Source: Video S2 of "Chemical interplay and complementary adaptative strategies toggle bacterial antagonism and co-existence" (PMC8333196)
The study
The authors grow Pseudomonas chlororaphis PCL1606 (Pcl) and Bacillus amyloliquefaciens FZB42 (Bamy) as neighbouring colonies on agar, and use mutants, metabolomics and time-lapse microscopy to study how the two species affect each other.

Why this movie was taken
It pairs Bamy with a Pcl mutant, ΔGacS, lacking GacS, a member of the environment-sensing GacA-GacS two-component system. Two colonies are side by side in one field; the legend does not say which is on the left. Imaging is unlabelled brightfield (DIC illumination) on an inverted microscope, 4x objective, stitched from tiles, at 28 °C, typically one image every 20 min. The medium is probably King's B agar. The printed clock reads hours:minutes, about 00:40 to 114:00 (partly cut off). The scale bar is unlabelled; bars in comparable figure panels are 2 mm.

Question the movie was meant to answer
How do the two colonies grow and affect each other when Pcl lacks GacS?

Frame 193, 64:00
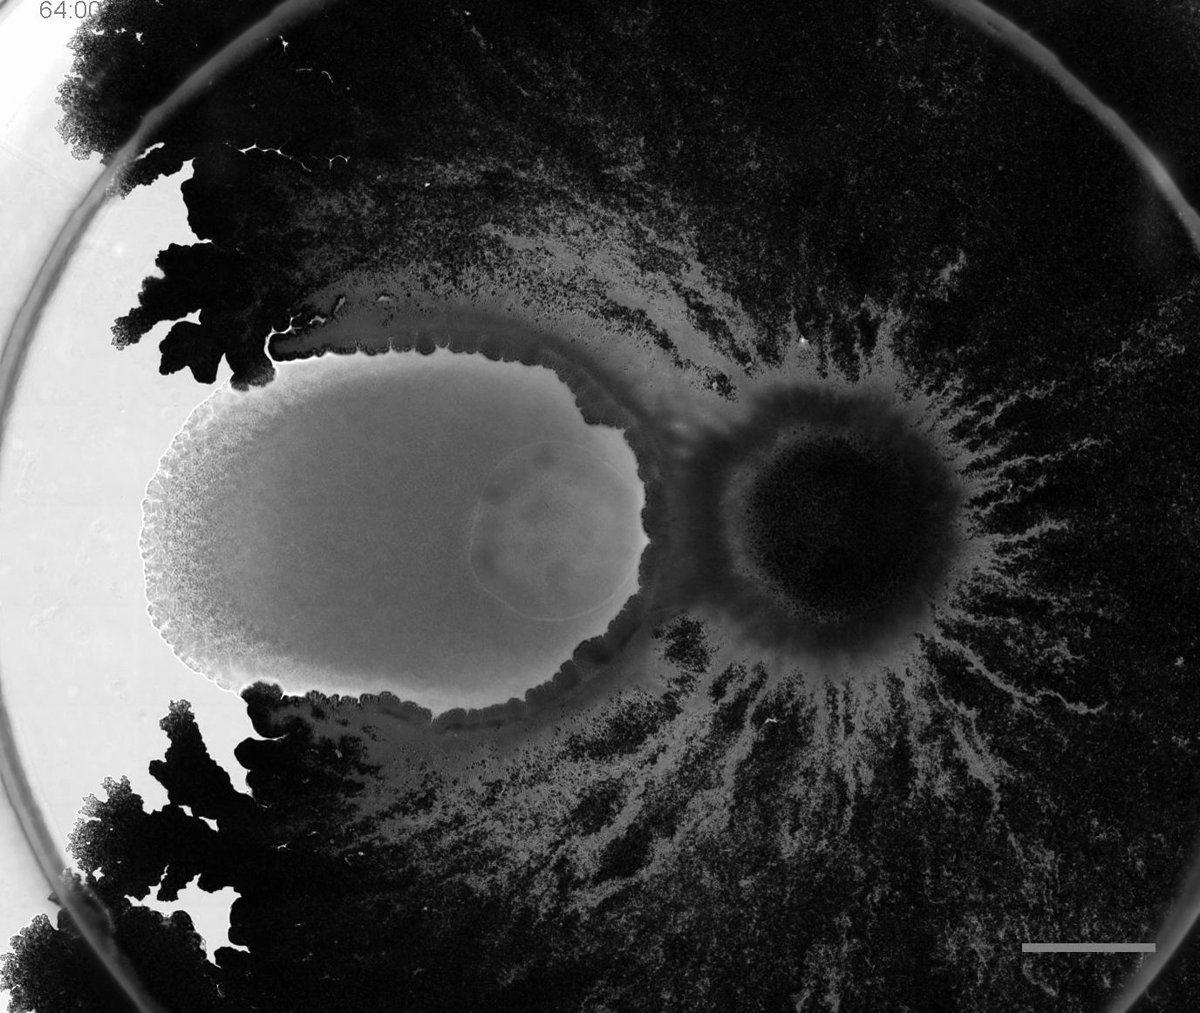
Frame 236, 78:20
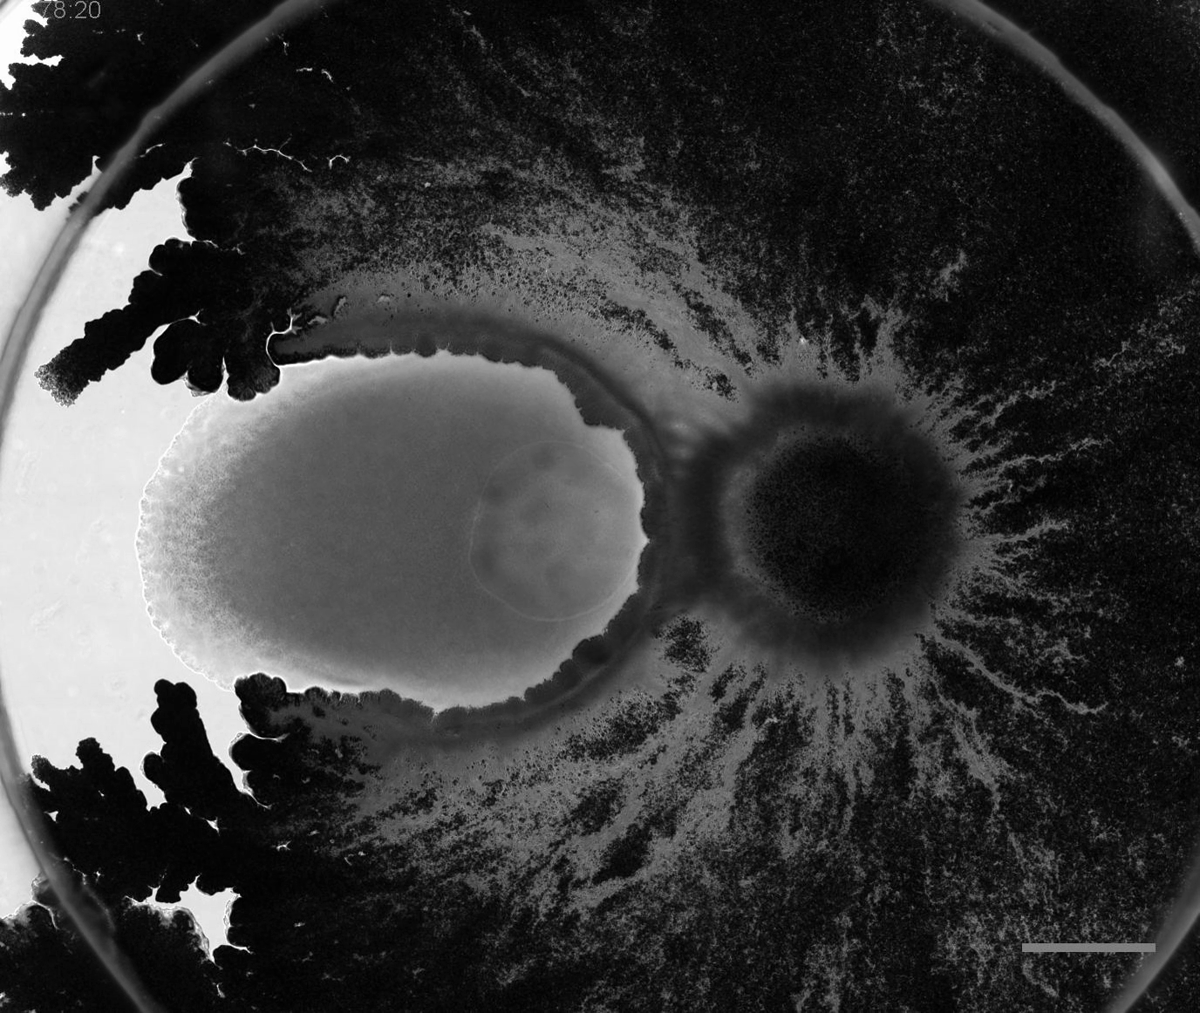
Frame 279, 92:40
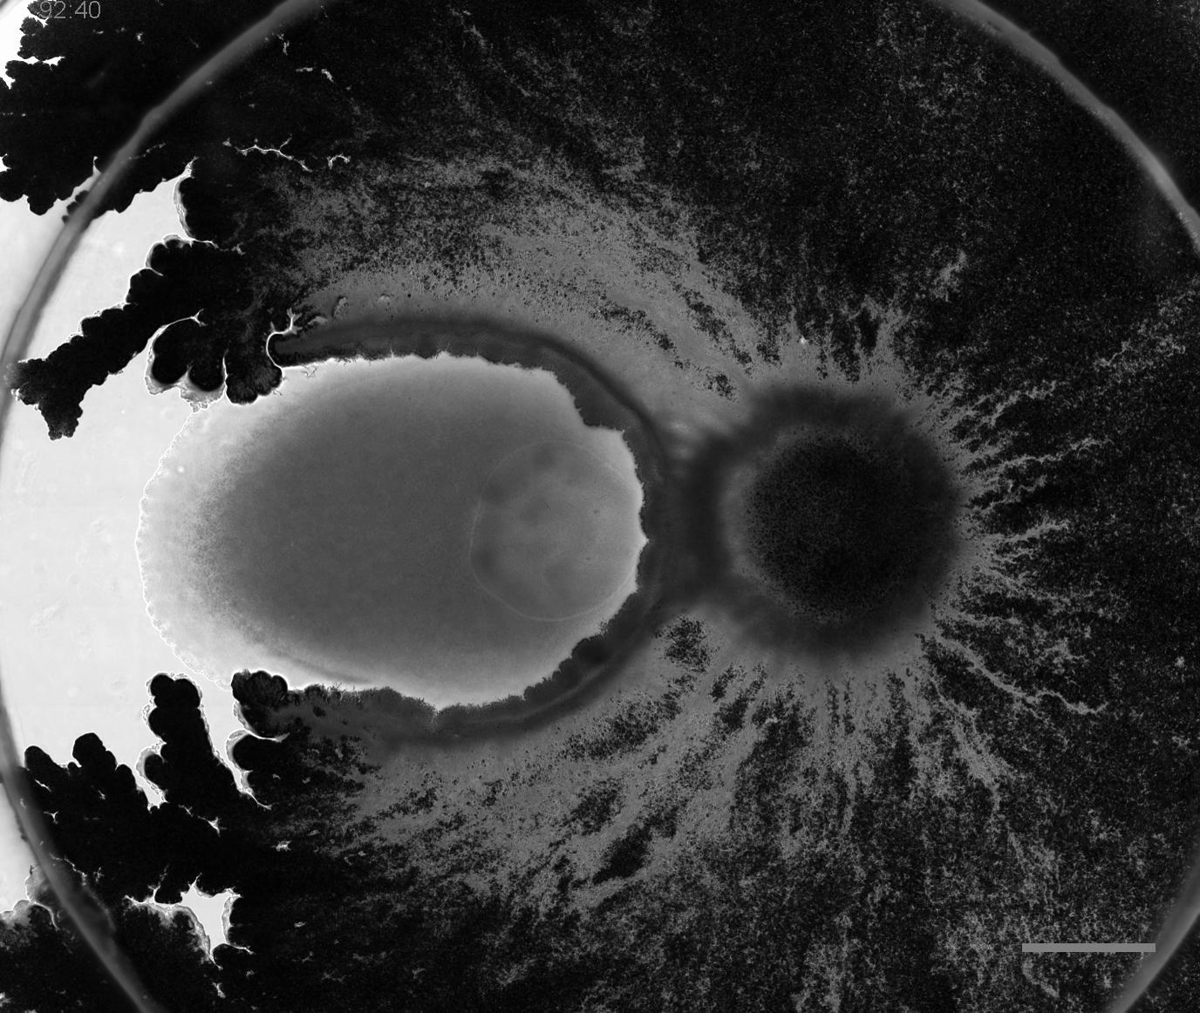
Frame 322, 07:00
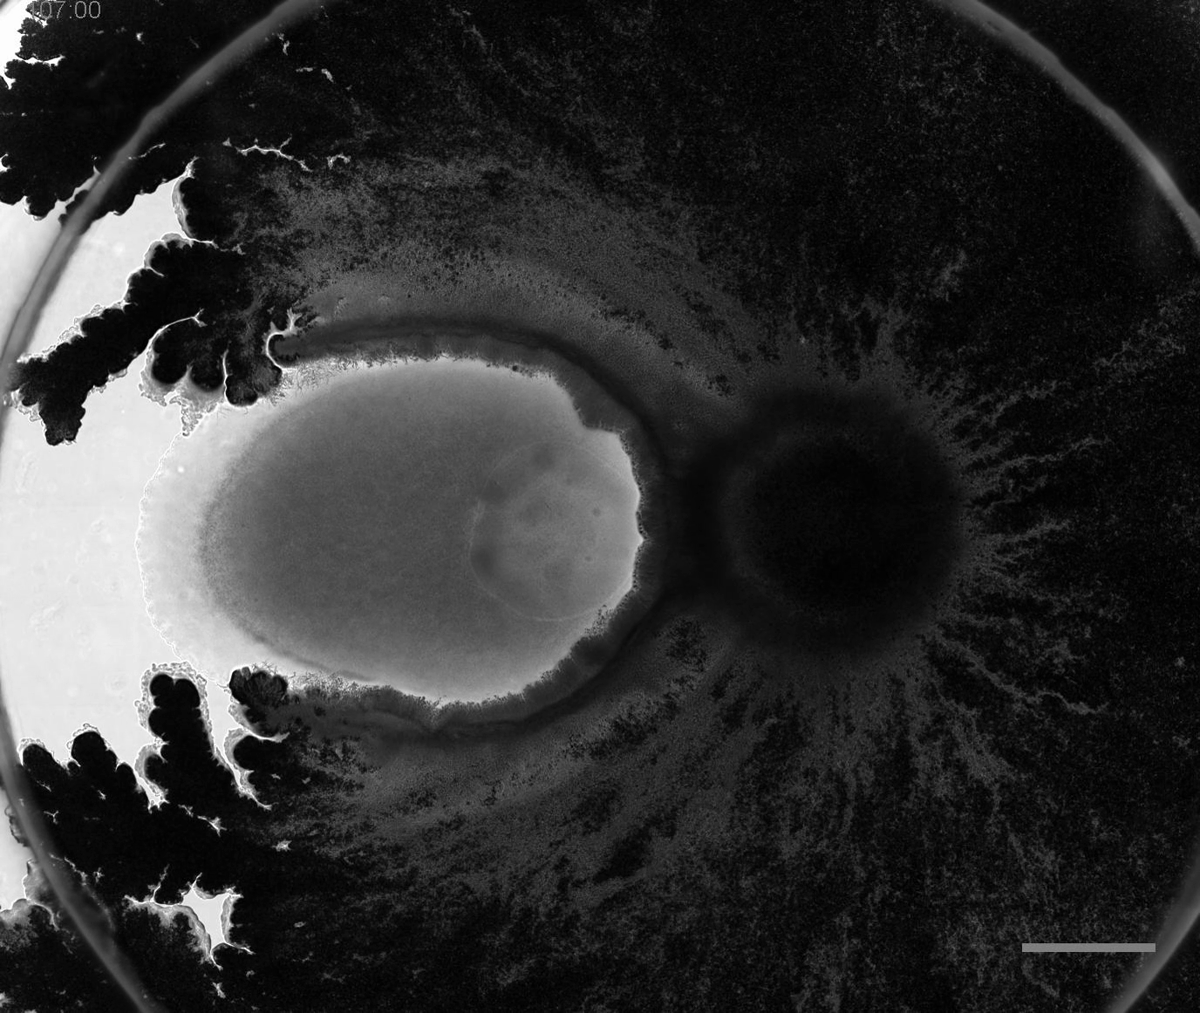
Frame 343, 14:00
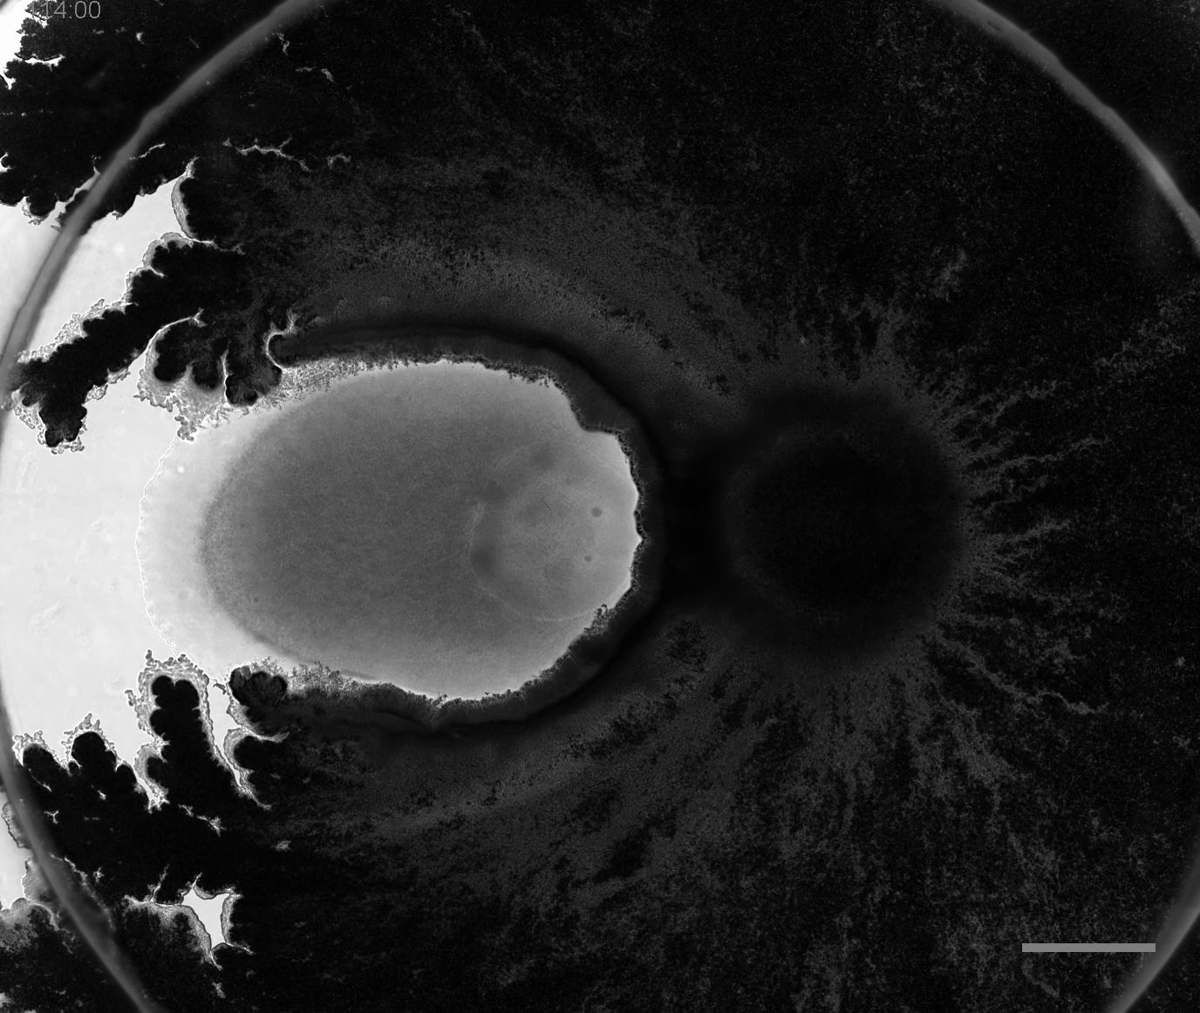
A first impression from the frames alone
A late darkening sweeps directionally through the old Bamy colony and reaches the zones beside Pcl late. Seen: the pale streaks and thin zone are at their clearest near 92:40-94:20. They dim first on the side away from Pcl (about 96-98 h), then in the core (about 100 h), the contact border (about 103-106 h), and last in the flanks near Bamy's outer front. Bare agar and Pcl do not darken to match, so a lamp drop is unlikely. Established: Bacillus colonies sporulate, make matrix and change wetting as they starve. Inference: a spatially ordered late developmental switch or a moving chemical or wetness front, delayed beside Pcl. This would be a colony-scale response days after all main growth stopped, and nothing in the background predicts it.

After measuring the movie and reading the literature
Old Bacillus colony darkens in an ordered sweep
In one movie, about four days after plating, a Bacillus colony brightened slightly and then let less than half as much light through, in an ordered sweep that took about 13 hours, started on the side away from its Pseudomonas neighbour and came last to the border and the flanks near bare agar; the cause is unknown.

What cannot be tested comes first. There is one movie of this pairing, no Bamy-alone dish, and no spore, humidity or chemical measurement. The sweep is seen; its cause is not.

The dark spreading colony is Bamy: Fig S5d appears to be this recording mirrored and labelled. After days of slow clearing, its light transmission falls. In 11,857 of 12,333 measurable Bamy blocks right of x=250 it ends below 0.7 of the late peak, against 2 of 1,015 bare-agar blocks and 0 of 1,144 in Pcl. Lamp, drift, focus and splicing do not explain it. It is not quite the whole colony: only 111 of 1,359 blocks in the outermost left fringe had darkened when the movie stopped.

The reported order holds: far side at 98 h, core about 101 h, contact strip 105-107 h, outer flanks 108-112 h. The delay beside Pcl is real but small: 0.7-2.2 h at matched positions in 5 of 5 bands; only the strip between the colonies lags more. The first reader missed that clearing usually speeds up just before the fall, in 11,265 of 12,333 blocks, though only 6,487 pass a stricter pulse test. Pcl is not wholly unaffected: its darkening stops and its surface grows grainier from about 98-101 h.

A starvation or maturation front is my first choice at about 40%, hardly ahead of a wetness front at 37%. Bamy near the last bare agar changes last, as starvation would predict. But the core is not first despite being oldest, left-right position predicts timing as well as distance to bare agar, and that distance reverses sign when the others are held fixed. The Pcl change favours a shared environmental cause. A developmental switch is therefore unproven.

Of four other colony movies, one shows strong late darkening: Video S1 with wild-type Pcl, 3,366 of 3,366 blocks in its dark zone, between about 50 and 76 h. It moves away from Pcl, has no comparable speeding-up beforehand and later re-brightens 3.2-fold. It may be related or a different event. The FusA clone shows a weak band; two others show none. Dependence on the neighbour is only a lead.

The paper does not mention the sweep. Fig S5d stops at 85 h; Figs 2 and 4 do not show it; Fig 1B brackets the S1 event silently. The nearest opened work, PMC12919038, describes a sporulation wave that follows colony expansion. What remains new is a late, far-side-first optical sweep in one dish. A Bamy-only dish with logged humidity and heat-resistant counts by zone would decide.

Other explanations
1. Wetness or drying front (about 37%). For: clearing then roughening suits loss of a surface film; Pcl also changes from about 98-101 h; left-right position is the strongest timing predictor and the front is nearly straight in the left flanks. Against: agar intensity unchanged and little shift; Video S1 re-brightens 3.2-fold, odd for drying. No humidity record.
2. Diffusing chemical, pigment or precipitate (about 18%). For: near-multiplicative attenuation in streaks, slight Pcl response, plausible speed. Against: agar does not stain; steady motion over the left half; a brightening leads.
3. Imaging artefact (about 5%). Against: agar constant, features registered, agar control 2 of 1,015 blocks. A local condensation film is not wholly excluded.
4. Regrowth in pale streaks or Pcl invasion (unlikely). Dark and pale pixels in the streaks scale alike.

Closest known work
NEAREST: PMC12919038 (opened, passages): B. subtilis biofilms show a fluorescent sporulation wave set by nutrient depletion. Same: ordered developmental wave in a Bacillus colony. Differs: begins at the inoculum edge, trails the expanding edge by about 12 h. Left as new: a late transmitted-light sweep starting on the far side, crossing the core later and ending at a neighbour and bare agar.
PMC6478825 (opened, passages): same Pcl strain with B. subtilis; contact raises sporulation to 95%. Sectors and counts, no sweep, LB, wild-type Pcl.
PMC10686836 (opened, passages): B. subtilis swarm maps, sporulation genes late in the centre; hours, no darkening reported in the passages read.
PMC5460217 (search summary only): biofilm surface texture and wetting; bears on drying.

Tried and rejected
Lamp or display scaling (agar constant); drift or focus loss; splice. Local age as sole timer (core follows far right). Bare-agar distance as sole timer (partial correlation changes sign). Pcl distance as sole timer (simple -0.61, partial -0.34). My earlier statements that the sweep crossed the whole colony, that the border lagged open flank by 4-5 h generally, and that Video S1 shows the same two-phase event: all narrowed by a check. Contact-strip grain ignored because it nears black. Six literature searches found no match.

